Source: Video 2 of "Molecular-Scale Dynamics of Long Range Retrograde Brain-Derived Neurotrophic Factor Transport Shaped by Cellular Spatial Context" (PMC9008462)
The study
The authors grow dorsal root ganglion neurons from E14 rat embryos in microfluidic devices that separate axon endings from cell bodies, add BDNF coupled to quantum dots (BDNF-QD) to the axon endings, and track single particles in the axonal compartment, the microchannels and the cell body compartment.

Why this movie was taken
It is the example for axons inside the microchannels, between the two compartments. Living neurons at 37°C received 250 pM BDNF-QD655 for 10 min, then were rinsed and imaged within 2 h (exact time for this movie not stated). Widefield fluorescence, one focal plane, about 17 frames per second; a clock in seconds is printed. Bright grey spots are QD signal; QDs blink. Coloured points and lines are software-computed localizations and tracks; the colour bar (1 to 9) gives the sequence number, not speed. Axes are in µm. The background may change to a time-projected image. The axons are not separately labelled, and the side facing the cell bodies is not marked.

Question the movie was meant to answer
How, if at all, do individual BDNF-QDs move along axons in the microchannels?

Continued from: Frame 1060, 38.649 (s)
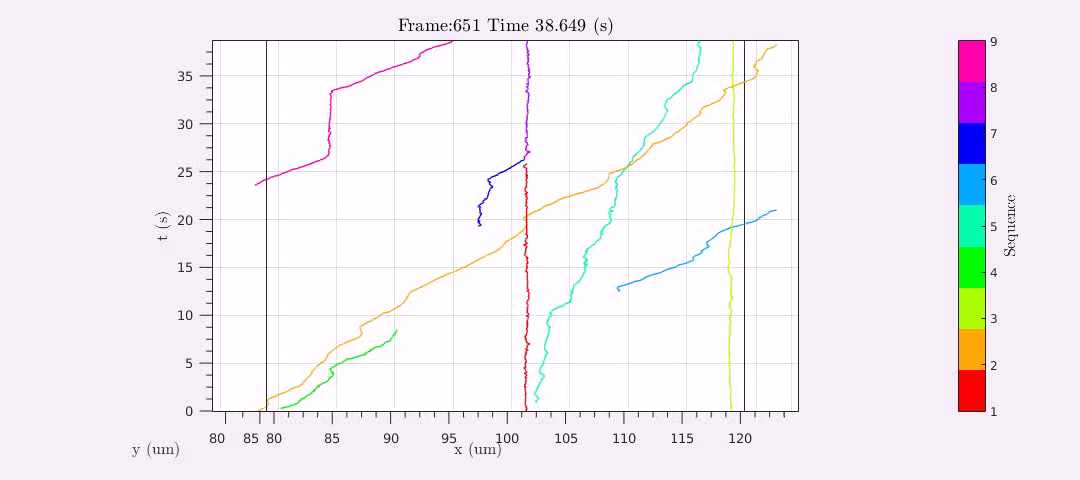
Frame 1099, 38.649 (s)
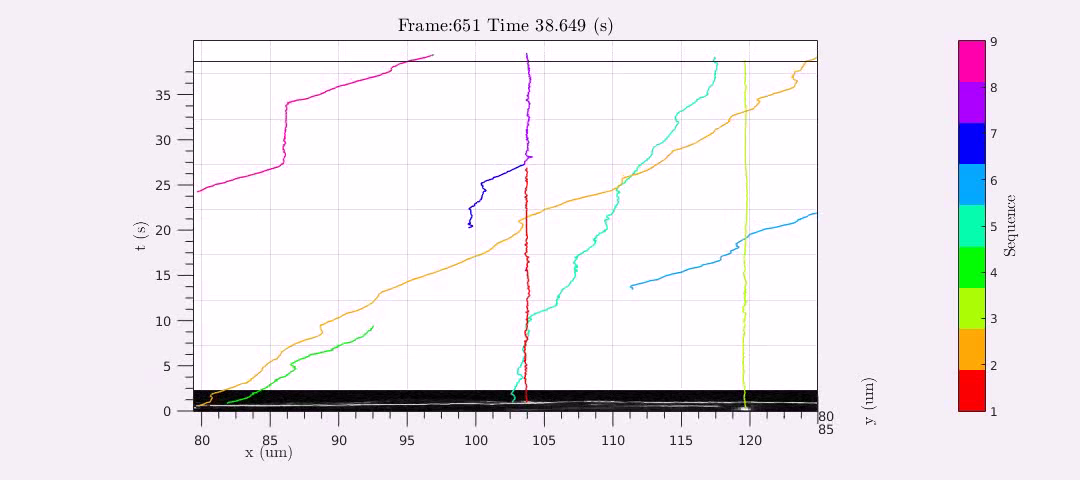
No biological time passes: the clock stays at 38.649 s while the plot turns square-on, then begins tilting back toward the image. Square-on, distance along the channel is no longer mixed with sideways position, so the carriers' speeds can be compared cleanly. BDNF cargoes average about 0.4 µm/s (slow cargo), 1.2 (longest-tracked and newest, pauses included) and 1.6 (the one that left the field). The newest nevertheless runs at about 2 µm/s when moving, so time spent halted shapes net delivery as much as motor speed does.

This view also shows that the slow cargo began slightly behind the central immobile dot, crept past it over roughly 8-9 s, then sped up just beyond. The longest-tracked cargo slowed at the same distance. The cargo that left the field had also paused 2-3 s just beyond, near 105 µm, before its track began. Repeated slowing at 103-105 µm hints at a local feature, such as an axon crossing or narrowing, but coincidence and separate axons remain possible. No hauled cargo shows a sustained reversal.

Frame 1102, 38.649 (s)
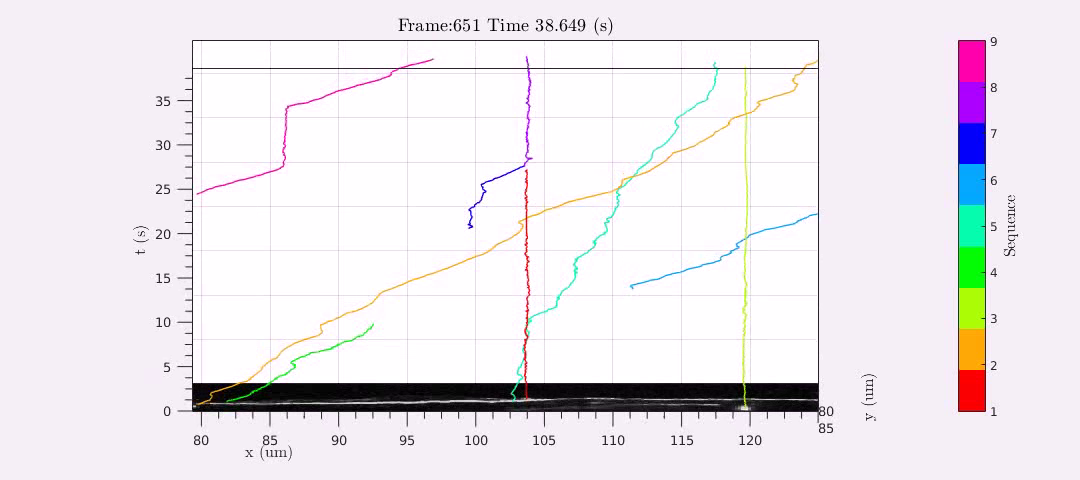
No biological time passes: the clock stays at 38.649 s and the plot only tilts slightly further back toward the image, so the BDNF cargoes do nothing new. The tracks still allow one comparison. The cargo that left the field ran at about 2.3 µm/s, slowed to roughly 0.7 for about 2 s, then left at about 2 again. The newest arrival likewise kept its speed across its halt. Re-engaged motors thus seem to return to nearly the same working speed, which fits brief loss of productive engagement better than a lasting change in the motor team, though two cargoes are few.

The slow cargo's stall near 110 µm ends at about 24.5 s, just as the longest-tracked cargo hesitates for a second or so within about half a micrometre along the channel. Their sideways separation makes contact unlikely, so this is probably coincidence, or a feature affecting both neighbouring paths.

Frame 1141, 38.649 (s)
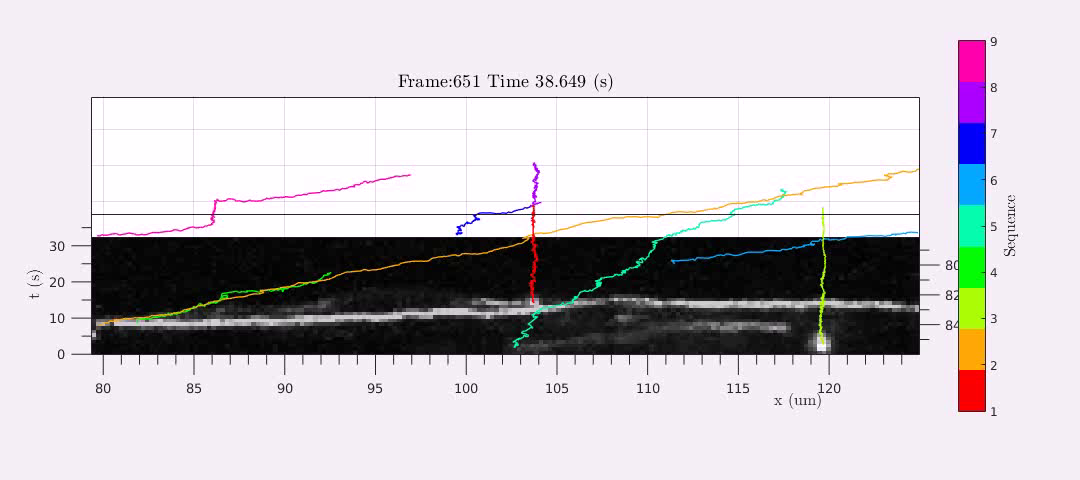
No biological time passes: the clock stays at 38.649 s while the plot tilts back toward the image, bringing the projected BDNF-QD paths into view. Two of the tracks now seem to cross early on, but this comes from the tilt and is not overtaking.

The paths suggest that cargoes run on several closely spaced routes. A faint trail runs beside the main route and bows away past 92 µm, where the former leader's first track ends. It lies roughly 1-2 µm sideways as haze and returns near 100 µm, about where the later track begins. The earlier frames show a blur moving along this bow between the two tracks, so this is probably one cargo following a neighbouring axon that curves out of focus and back.

Near 105-110 µm the main route bows slightly away from a straighter line. The cargo that left the field came along that line as a faint dot before it was first tracked, about half a micrometre to the side, so closely spaced microtubules or axons probably run here too. The slow cargo's separate trail remains distinct.

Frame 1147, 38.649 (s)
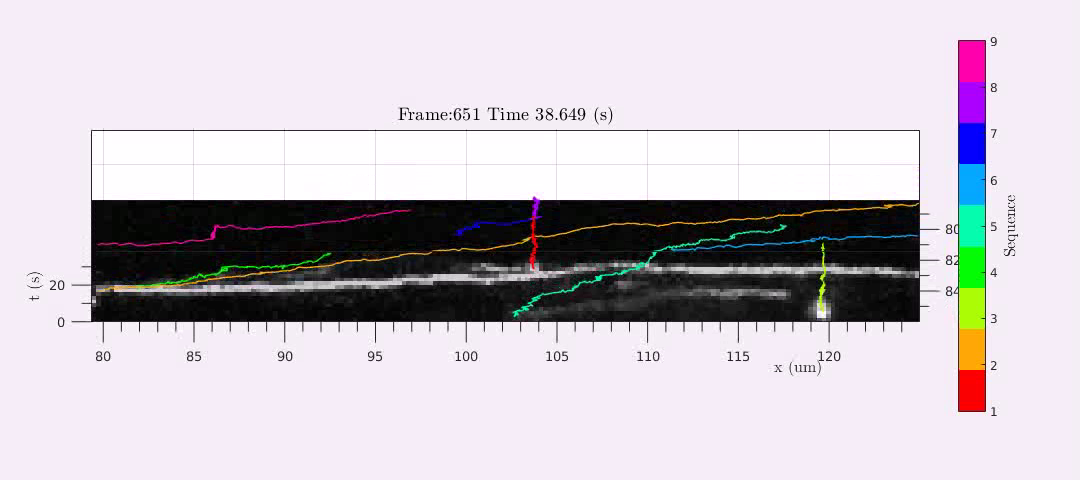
No biological time passes: the clock stays at 38.649 s while the plot tilts further toward the image, so the BDNF cargoes do nothing new, and slopes now mix time with sideways position.

Comparing tracks with the projected BDNF-QD signal still shows how unevenly the routes are used. The slow cargo's faint trail stops near 118 µm, where its own track ends, so no other in-focus QD is seen beyond that point on this path during the 38 s. A defocused blur did reach about 120 µm nearby, so unseen traffic at other depths cannot be excluded. The main route, by contrast, carried at least three tracked cargoes over different stretches. This probably reflects sparse labelled BDNF and unequal uptake between axons, though carriers without a QD would be missed.

The former leader's track follows the faint branch beside the main route until about 92 µm, which supports a real sideways departure rather than a localization error.

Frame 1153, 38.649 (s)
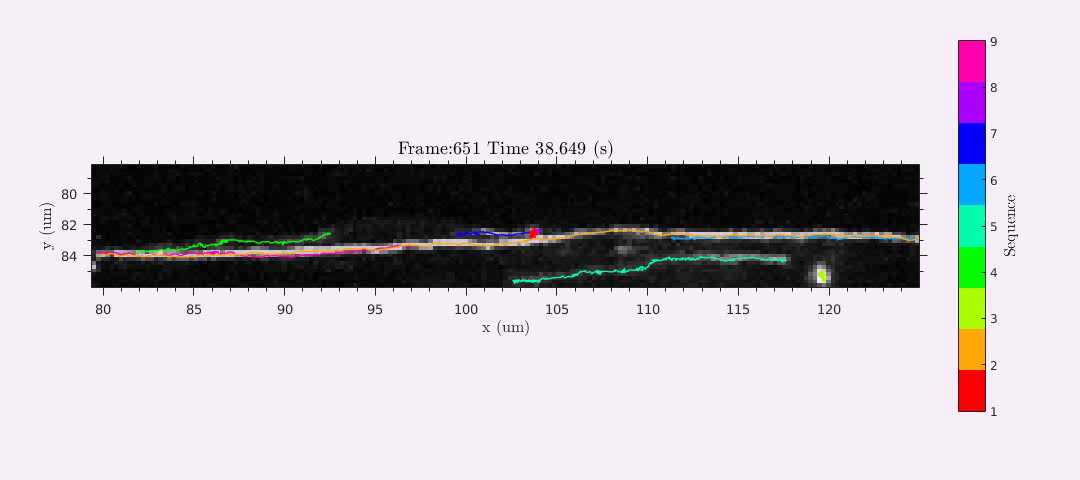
No biological time passes: the clock stays at 38.649 s while the plot lies flat over the projected BDNF-QD image, showing position without speed.

One sideways step stands out. The slow cargo shifts about 0.6-0.7 µm sideways near 110 µm, while moving between two of its stalls rather than during either. The former leader shifts only 0.2-0.3 µm where it hesitated near 87 µm, little beyond localization scatter. The slow cargo's motors may have been switching microtubules or rounding a bend in the axon; the movie cannot tell which. The newest arrival halted near 86 µm without such a step, so pausing does not require one. It joins the longest-tracked cargo's line by about 96 µm, supporting a shared axon or tight bundle.

The slow cargo passes about 3 µm to the side of the central immobile dot, which weakens the earlier hint of one local feature slowing both routes there. Overall, hauled cargoes move one way with pauses and no sustained reversal, consistent with dynein-driven transport toward the soma, though neither motor nor soma side is marked.

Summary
From other work, BDNF bound to its receptors is endocytosed at axon endings and carried to the soma by dynein along microtubules (PMC10005780). Here, sparse BDNF-QDs show the middle of that route. Six of the tracks, probably five cargoes, advance toward the same end of the channel, and several fainter or defocused untracked QDs travel the same way; two tracked dots only jiggle. The longest-tracked cargo covers about 45 µm in 38 s (about 1.2 µm/s), slowing and resuming, notably near 19-20 s and 35-36 s. The former leader is tracked over about 11 µm until 8.4 s, creeps on out of focus, is tracked again at about 19-26 s, then passes the central dot and fades near 109 µm. Another cargo, halted near 105 µm until about 10 s, leaves the field at about 21 s, averaging 1.6 µm/s while tracked. The newest enters at about 23.5 s at roughly 2 µm/s, halts for 6-7 s, then restarts at about 33.5 s at similar speed. The slow cargo gains 15 µm (0.4 µm/s) in short steps. Motors therefore seem to engage and disengage separately on each carrier. After 38.649 s only the view changes.

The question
Individual BDNF-QDs move along the channel by sustained, one-way, stop-and-go travel: averages are about 0.4-1.6 µm/s, runs about 2 µm/s, and no reversal exceeds a few tenths of a micrometre. Two tracked dots are not transported. The frames from 8.741 to 38.530 s show the motion directly; the distance-time plots at 38.649 s show runs as shallow slopes and halts as near-vertical segments. The movie answers how they move clearly for these few cargoes, which behave as motor-driven rather than diffusing. In sensory axons, fluorescent NGF given to the endings also moves by stop-and-go, mostly retrograde but occasionally anterograde (PMC4735336). The wider question is only partly answered: the soma side, motor, axons and internalization are unmarked, so dynein-driven retrograde transport is a well-supported inference.

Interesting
1. The newest cargo halts, then resumes at about its earlier speed. Its motor team may lose and regain productive engagement without changing composition. The halt is certain; the mechanism is a guess. Imaging labelled dynein and kinesin with BDNF-QD, or mildly inhibiting dynein, would test whether halts lengthen while run speed holds.

2. A faint dot stays near 108.6 µm for about half a minute, then travels about 3 µm in the common direction in the last seconds. Immobile dots may therefore include long-paused carriers, not only stuck QDs. The movement is fairly secure, although blinking briefly interrupts the dot before it leaves. Longer recordings, with a surface-QD quench or acid wash, would separate paused carriers from QDs outside axons.

3. The cargo that left the field slows near 118 µm on reaching a faint stationary dot, which is not seen afterwards; the longest-tracked cargo later slows close by. Stalled carriers may act as roadblocks, be displaced or be picked up, but blinking could also explain the loss. Confidence is low with two cargoes. Labelling mitochondria, lysosomes and microtubules alongside BDNF-QD would show whether slowing recurs at fixed obstacles.

